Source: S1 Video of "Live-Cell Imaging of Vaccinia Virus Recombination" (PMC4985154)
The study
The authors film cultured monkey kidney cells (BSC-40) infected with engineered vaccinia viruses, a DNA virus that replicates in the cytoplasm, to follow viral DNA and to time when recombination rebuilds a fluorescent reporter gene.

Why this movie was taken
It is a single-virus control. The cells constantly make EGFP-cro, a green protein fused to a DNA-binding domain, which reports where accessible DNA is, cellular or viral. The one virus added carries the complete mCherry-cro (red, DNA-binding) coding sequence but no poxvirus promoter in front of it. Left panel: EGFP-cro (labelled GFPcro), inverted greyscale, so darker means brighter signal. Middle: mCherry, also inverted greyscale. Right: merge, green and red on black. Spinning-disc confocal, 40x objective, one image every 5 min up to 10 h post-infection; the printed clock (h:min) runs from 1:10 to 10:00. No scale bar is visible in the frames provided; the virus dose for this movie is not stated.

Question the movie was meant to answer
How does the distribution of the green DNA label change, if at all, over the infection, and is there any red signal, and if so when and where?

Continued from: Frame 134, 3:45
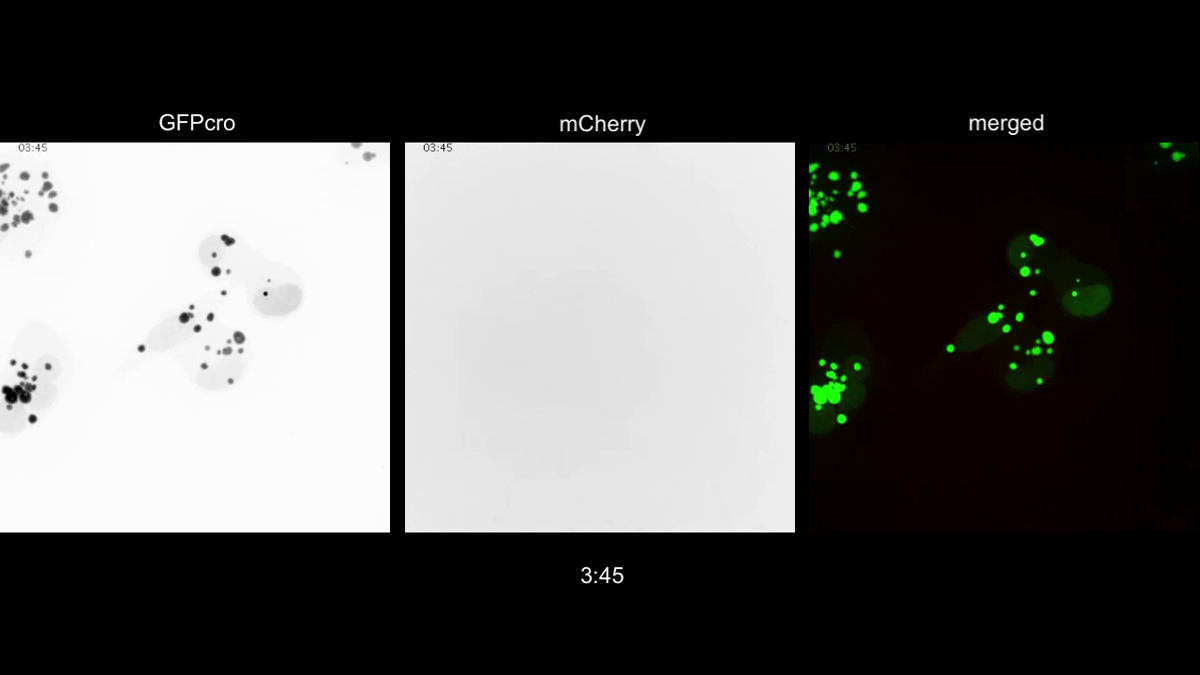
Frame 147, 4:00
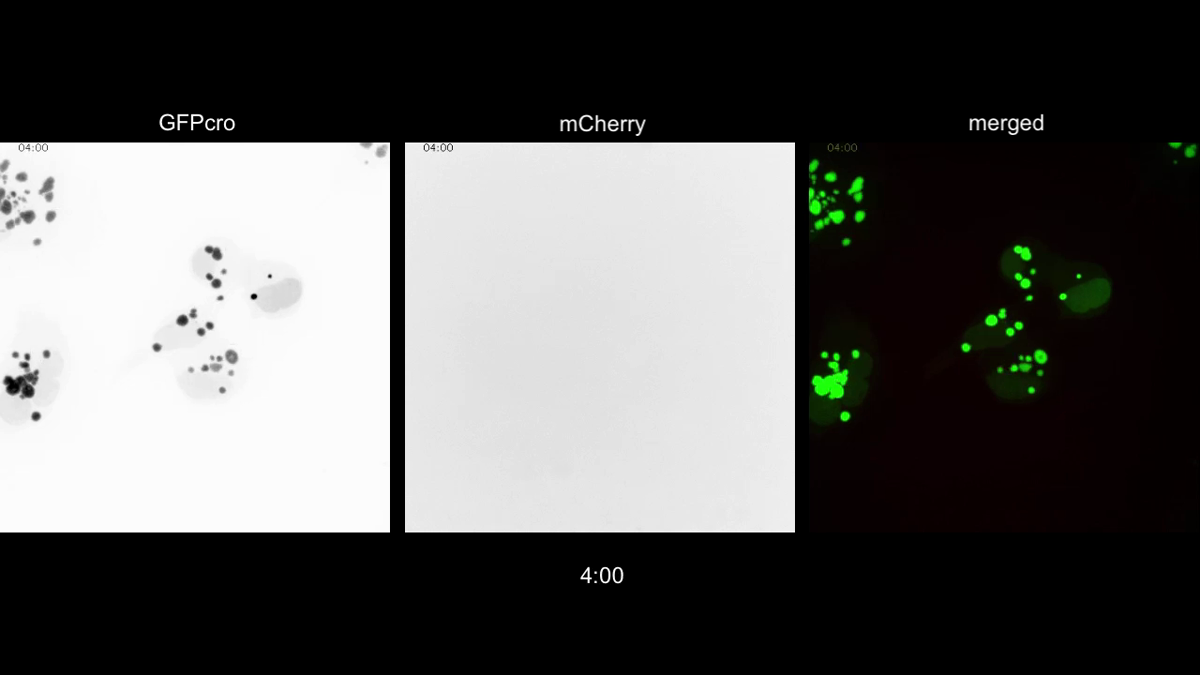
The largest factory in the lowest cell may be reorganising internally. Its EGFP-cro signal is slightly paler in the centre from 3:45 and forms a ring by 4:00, when the centre is about a fifth dimmer than the rim, as if a DNA-poor space is opening inside. In other work, factories become irregular as they develop cavities holding viral mRNA and host translation factors [PMC6964908]; reduced sensor access or a focus effect could also explain it.

Contact still does not reliably become fusion. In the uppermost cell, a small lobe reappears beside the largest factory at 3:50, so the single body I read as fusion at 3:45 may have been overlap. Its two-lobed clump loosens at 3:50, then packs together again. In the cell with many scattered factories, marginal sites join into an elongated mass by 3:55.

The fourth cell's main site moves from over the nucleus to just beyond its edge, supporting a cytoplasmic location. The elongated cell keeps drawing back, its nucleus becoming less stretched. mCherry remains undetectable in cells.

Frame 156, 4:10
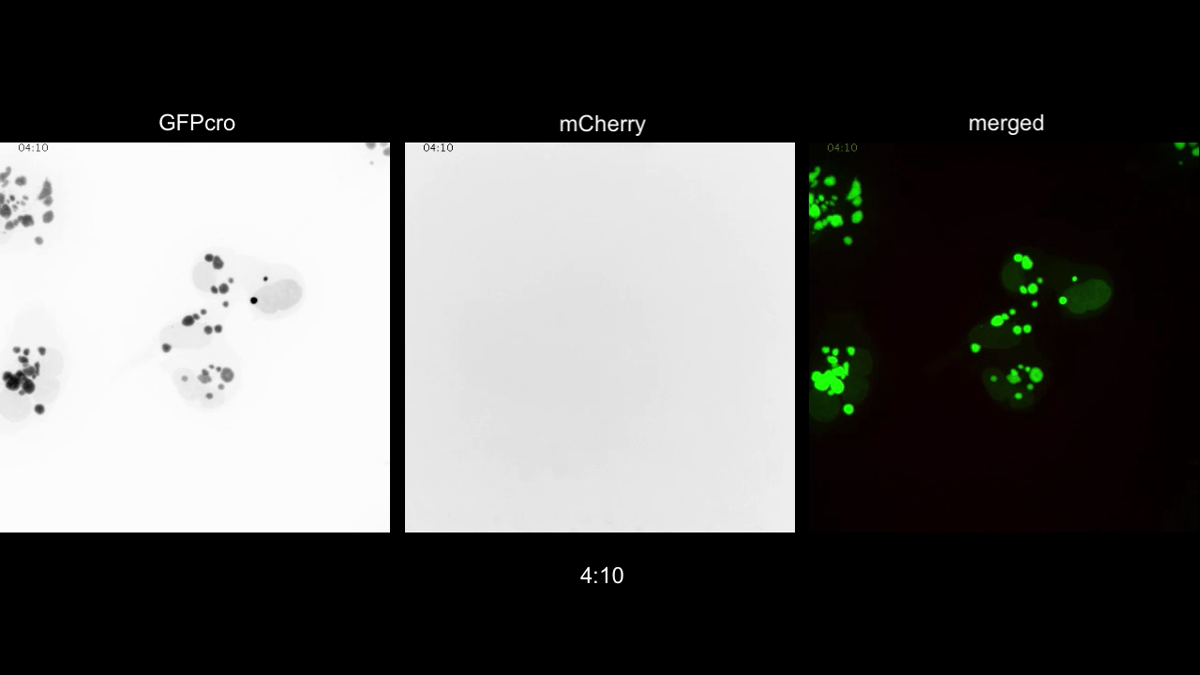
The ring in the lowest cell's largest factory is filling in again. Its pale centre is still present at 4:05 and 4:10, so it was not a one-frame focus flicker, but it is shallower than at 4:00. A space that EGFP-cro briefly did not fill, or a passing change in sensor access or depth, fits better than a cavity that keeps growing.

Contacts between factories keep changing without clearly ending in fusion. In the uppermost cell, the small lobe shifts around the largest factory yet keeps its own outline, which favours overlap as the explanation for the single body at 3:45. The elongated cell's two small sites separate by 4:05, then line up against its largest factory by 4:10, while its front factory and nucleus continue drawing back. In the cell with scattered factories, the marginal mass tapers to a point by 4:10, probably deformed by local cytoskeletal pull or flow.

The fourth cell's main site becomes slightly larger, consistent with continuing replication, although it is too bright for the display to show further brightening. Its nucleus remains clearly labelled. mCherry is still undetectable.

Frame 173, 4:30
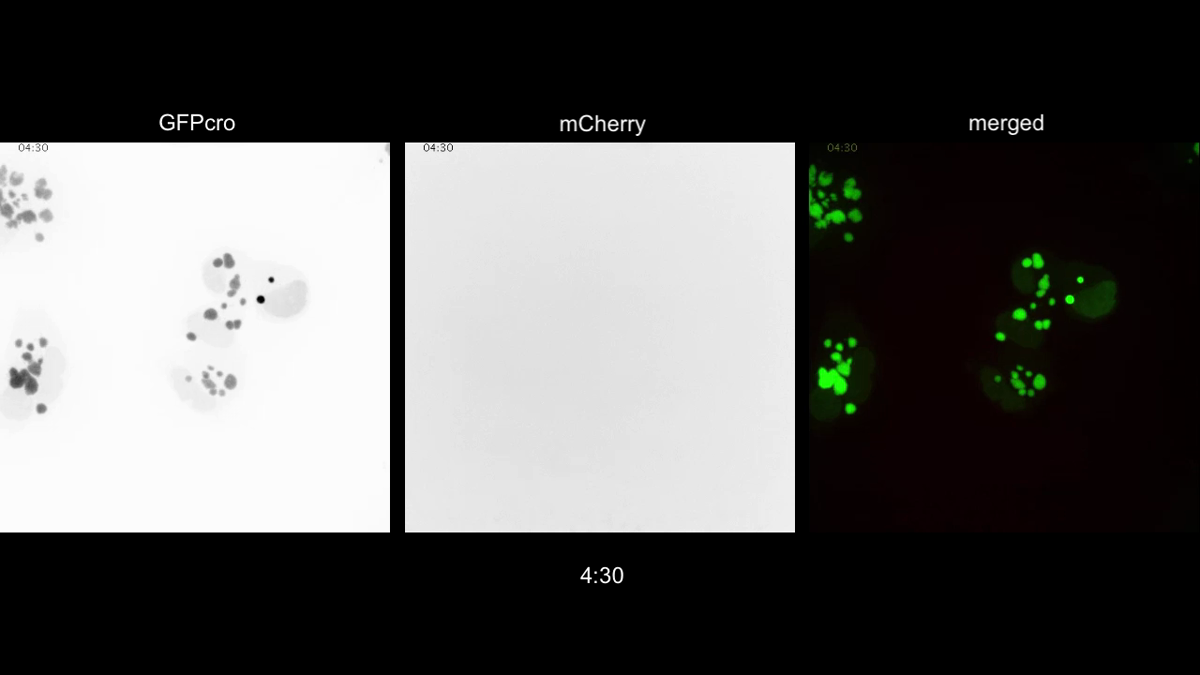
EGFP-cro is now falling together across the field. Factories in every older cell lose about a fifth to a quarter of their intensity between 4:10 and 4:30, and the fourth cell's nucleus loses about a sixth. Such synchrony in infections of different ages suggests bleaching, exposure or focus contributes, on top of any packaging of viral DNA or loss of sensor. The fourth cell's main site cannot argue against this, because it sits at the top of the display range; its smaller site is still growing.

Factory outlines change too. In the cell with scattered factories, sites grow patchy by 4:25, and one near its far margin looks notched by 4:30, possibly DNA-poor spaces opening. In the lowest cell, the ring is gone by 4:15, so that pale centre lasted only about half an hour.

In the uppermost cell, the small lobe parts from the largest factory by 4:15, while a different small site comes up against it from 4:20 and is joined to it by 4:30. In the elongated cell, the small site touching the largest factory loses its separate outline by 4:20, so fusion is likely. Its process withdraws as the nucleus and front factory continue back toward the cluster. mCherry remains undetectable.

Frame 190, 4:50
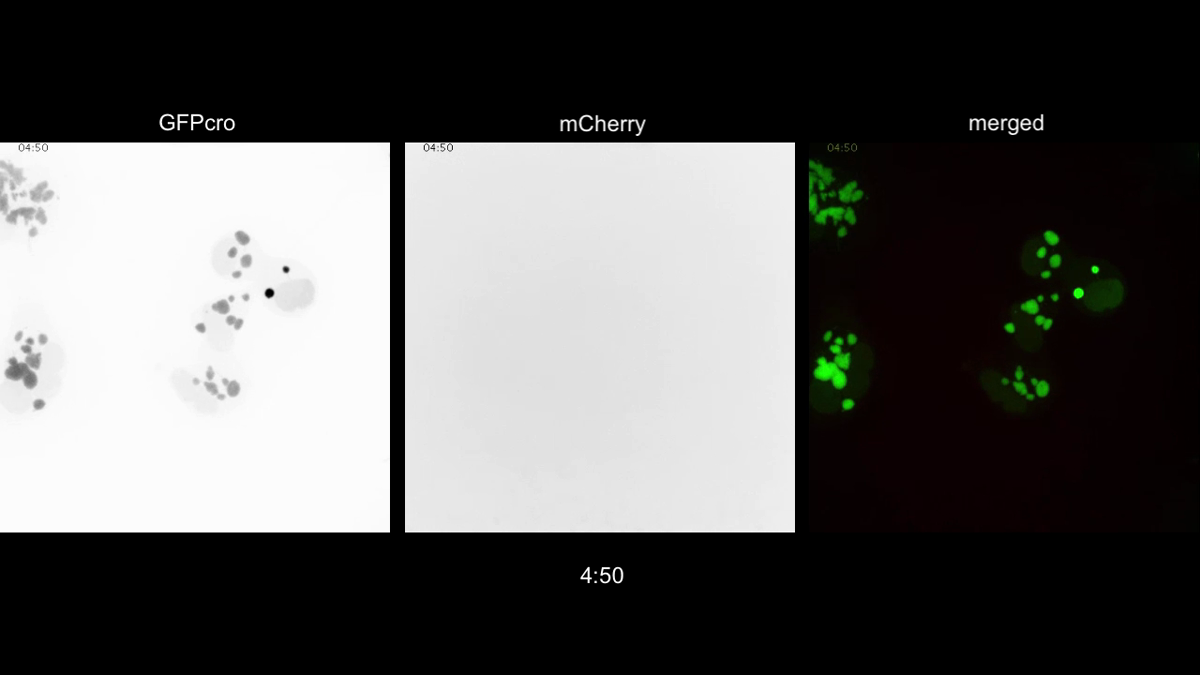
Factories touching one another have different fates within a single cell. In the uppermost cell, the upper pair that had stayed in contact comes apart by 4:35, and its smaller member moves over the nucleus. Below, a small site has fused with the largest factory: the joint body is pear-shaped at 4:35–4:40, then rounds up by 4:45–4:50. The small lobe that earlier shifted around this factory ends below it as a separate site. Four rounded sites remain by 4:50. Rounding after contact fits true coalescence of soft compartments, while separation suggests that membranes or a gel-like matrix kept other pairs apart; in other work, ER remnants line such boundaries and collisions do not always fuse factories [PMC6964908].

The cell with scattered factories behaves differently: its sites lose their round outlines, grow angular and patchy, and join into irregular strips while paling further. That could be factories spreading and breaking down their boundaries as they mature, though crowding in depth could look similar.

The fourth cell's two sites stay intense as it moves with its neighbours, consistent with a younger infection. mCherry remains undetectable, including where factories join.

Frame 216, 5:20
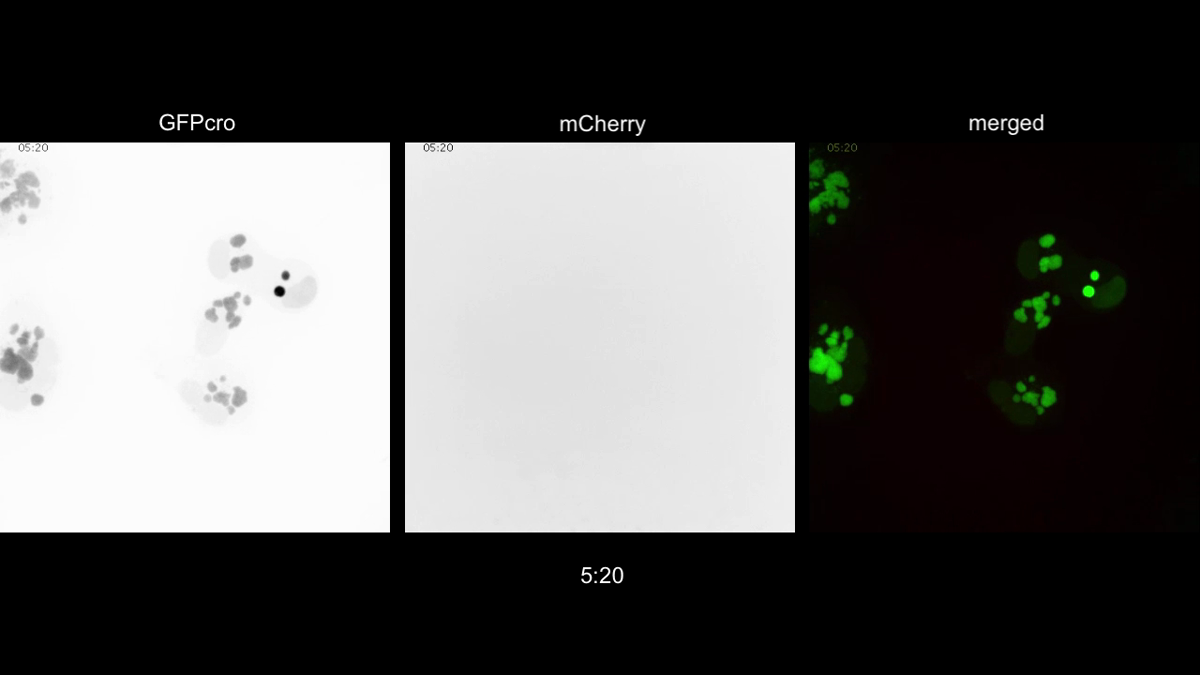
Factories are now gathering into fewer, more compact groups. In the uppermost cell, the four sites that were separate at 4:50 drift together beside the nucleus: the lower three touch by 5:15 and form one lobed body by 5:20, though fusion is unproven given how earlier contacts came apart. In the elongated cell, the front factory slides back along the nucleus from about 5:05 and joins the others at one pole, consistent with cytoskeletal transport or flow toward a shared site.

The cell with scattered factories weakens my idea that its boundaries were breaking down: its angular strips draw into fewer, rounder lobes by 5:15, more like coalescence, although part of the cell leaves view.

In the fourth cell, the smaller site enlarges and becomes slightly paler, as if growing viral DNA is outpacing a limited sensor supply. Its main site moves against the nucleus, which becomes crescent-shaped, perhaps pushed aside by the expanding viral compartment. mCherry remains undetectable.

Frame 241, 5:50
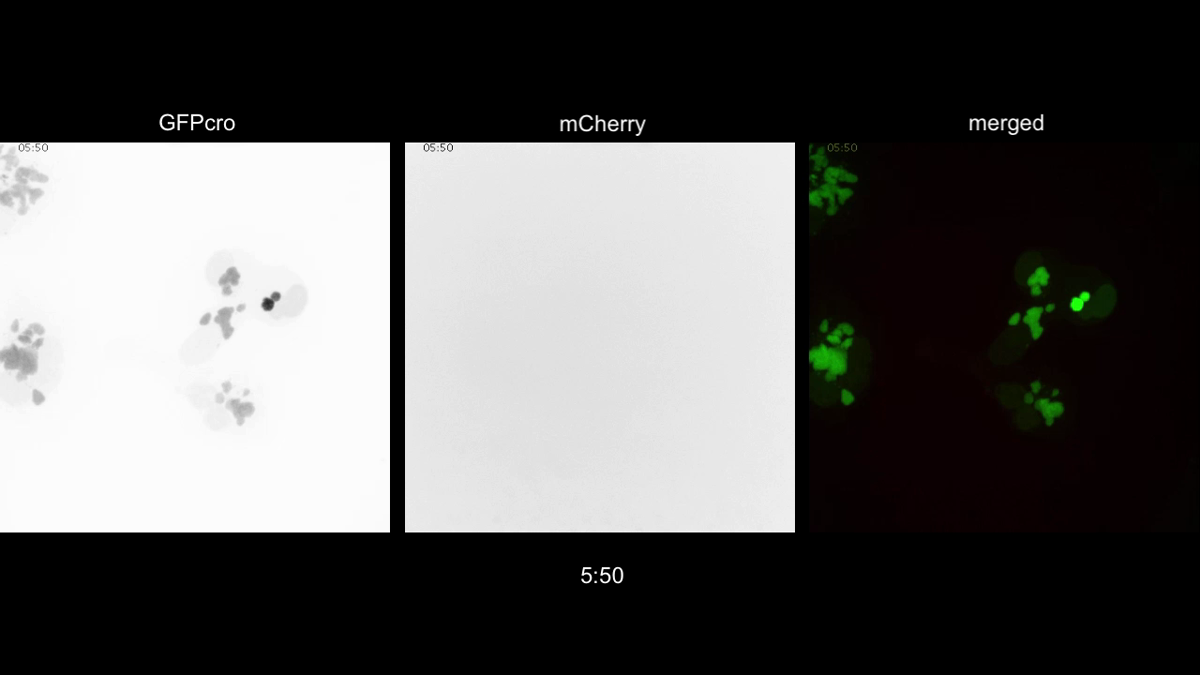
The factories in the uppermost cell are probably coalescing. Its remaining separate site moves down onto the lobed body by 5:30, and by 5:40 they form one compact, knobbly mass. A lobe still stands out at 5:50, so mixing may be incomplete. In the elongated cell, neighbouring sites blend into a branched body by 5:35, but one arm separates by 5:45, again showing that contact can reverse. These irregular outlines suggest soft compartments reshaped by cytoskeletal forces or internal membranes.

In the fourth cell, the two sites close in on each other and touch by 5:45–5:50. Their combined signal climbs to about 5:30, then falls by roughly a sixth by 5:50, so DNA spreading over a fixed sensor pool is not enough to explain the loss. Factories in every cell dim by a tenth or more in the single step from 5:40 to 5:45, which points to focus or exposure for much of that drop. Its nucleus stays indented on the side facing the sites.

The cell with scattered factories keeps separate angular lobes, so the coalescence I inferred at 5:20 has not progressed. mCherry remains undetectable despite these mergers.

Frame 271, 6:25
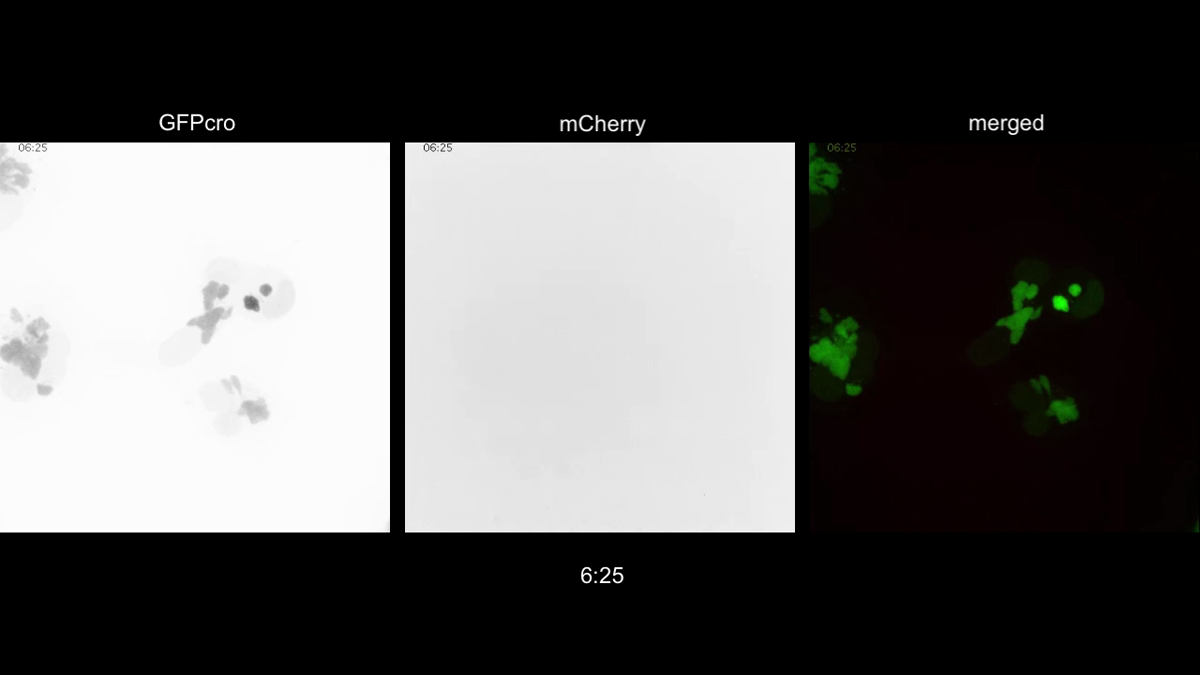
Viral factories in the elongated cell are probably coalescing again, this time more completely. The arm that had separated by 5:45 rejoins the branched body by 6:10. The small site on the opposite side joins by 6:15, leaving one three-armed body at 6:25. Its pointed arms suggest that membranes or cytoskeletal pull shape the compartment faster than it can round up. The uppermost cell's mass loosens into lobes by 6:05, then elongates toward this body until the two nearly touch. The cells' boundaries are not visible here, so this need not mean that viral DNA is shared.

The fourth cell's two sites separate from 6:00, so their contact at 5:50 was temporary. Its main site turns from round to angular by 6:10, a younger infection now following its neighbours' maturation, and its nucleus curves around the pair. Dimming continues in every cell, so its fading is only partly its own. From 6:10 a faint, straight line of EGFP-cro specks runs out from this cell's margin, perhaps along a thin process or retraction fibre. In the lowest cell, small sites become thin strips beside the main mass, again implying deformation.

mCherry remains undetectable in cells, so these mergers still bring no detectable reporter expression.

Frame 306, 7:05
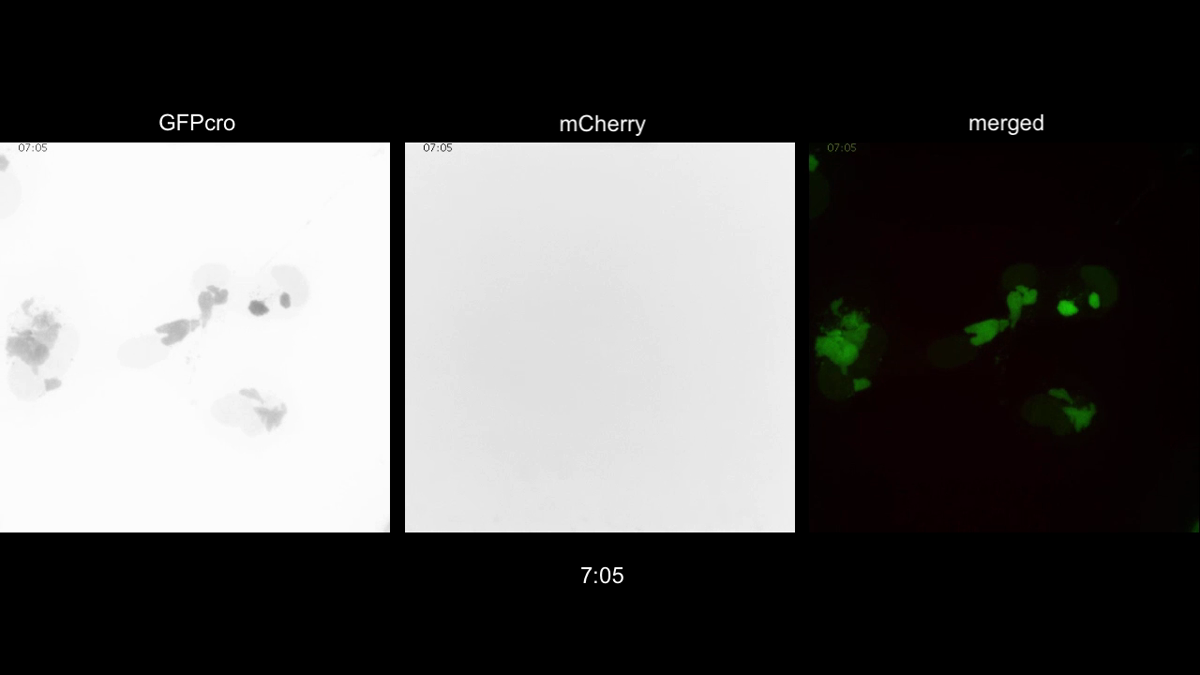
Two neighbouring cells now appear to be pulling apart, with their viral DNA remaining separate. The elongated cell's nucleus moves away from the cluster, reversing its earlier retreat, and its three-armed factory draws in by 6:45, then forks again by 6:55. The uppermost cell's mass sends a narrow tail to it at 6:45–6:55, but by 7:05 only a small piece lies between them. Brief contact or overlap, with stretching by cytoskeletal forces, fits better than cell-to-cell mixing.

In the fourth cell, the two sites approach by 6:30–6:35, the main one becomes notched at 6:45, and they end further apart, again without fusing. The large-mass cell repeats this: a marginal site bridges to the main body at 6:30–6:40, then parts from it by 6:50. The mass also frays at its margins.

Faint EGFP-cro specks scatter around the fourth cell's main site from 6:30–6:35 and near the elongated cell from about 6:40, and the straight line of specks beyond the fourth cell lengthens. In other work, new mature virions appear mostly outside factories from about 5 h [PMC6964908], so these could be new particles; small factory fragments or protein aggregates remain possible.

mCherry remains undetectable in cells at 7:05, well into the infection.

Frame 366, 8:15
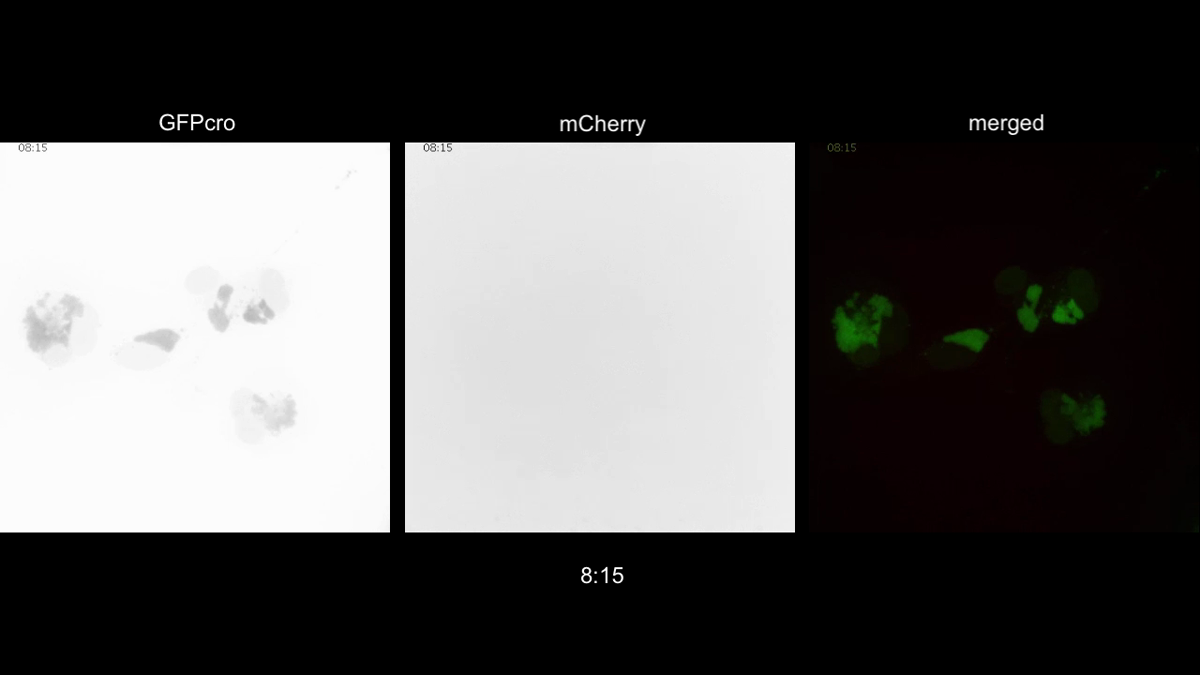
The infected cells are consolidating their viral DNA beside the nucleus while the compartments become more irregular inside. In the elongated cell, the forked factory closes its cleft by 7:25–7:40, and the small piece toward the uppermost cell draws in and joins it by about 8:00, leaving one tapered body. That piece therefore probably belonged to the elongated cell, supporting separation rather than DNA exchange between neighbours. In the large-mass cell, a detached marginal site likewise joins the main body by 7:40.

The fourth cell's two sites close up and meet by 8:00, then form a lobed body with pale gaps by 8:15. Incomplete merging, or DNA-poor spaces like those of mature factories, could explain the gaps. Its signal now approaches that of older infections. The lowest cell's strips become a granular, ragged mass, perhaps through fragmentation or DNA packaging into virions.

Nuclei remain faintly labelled, so host chromatin still holds some EGFP-cro. mCherry stays undetectable despite these mergers.

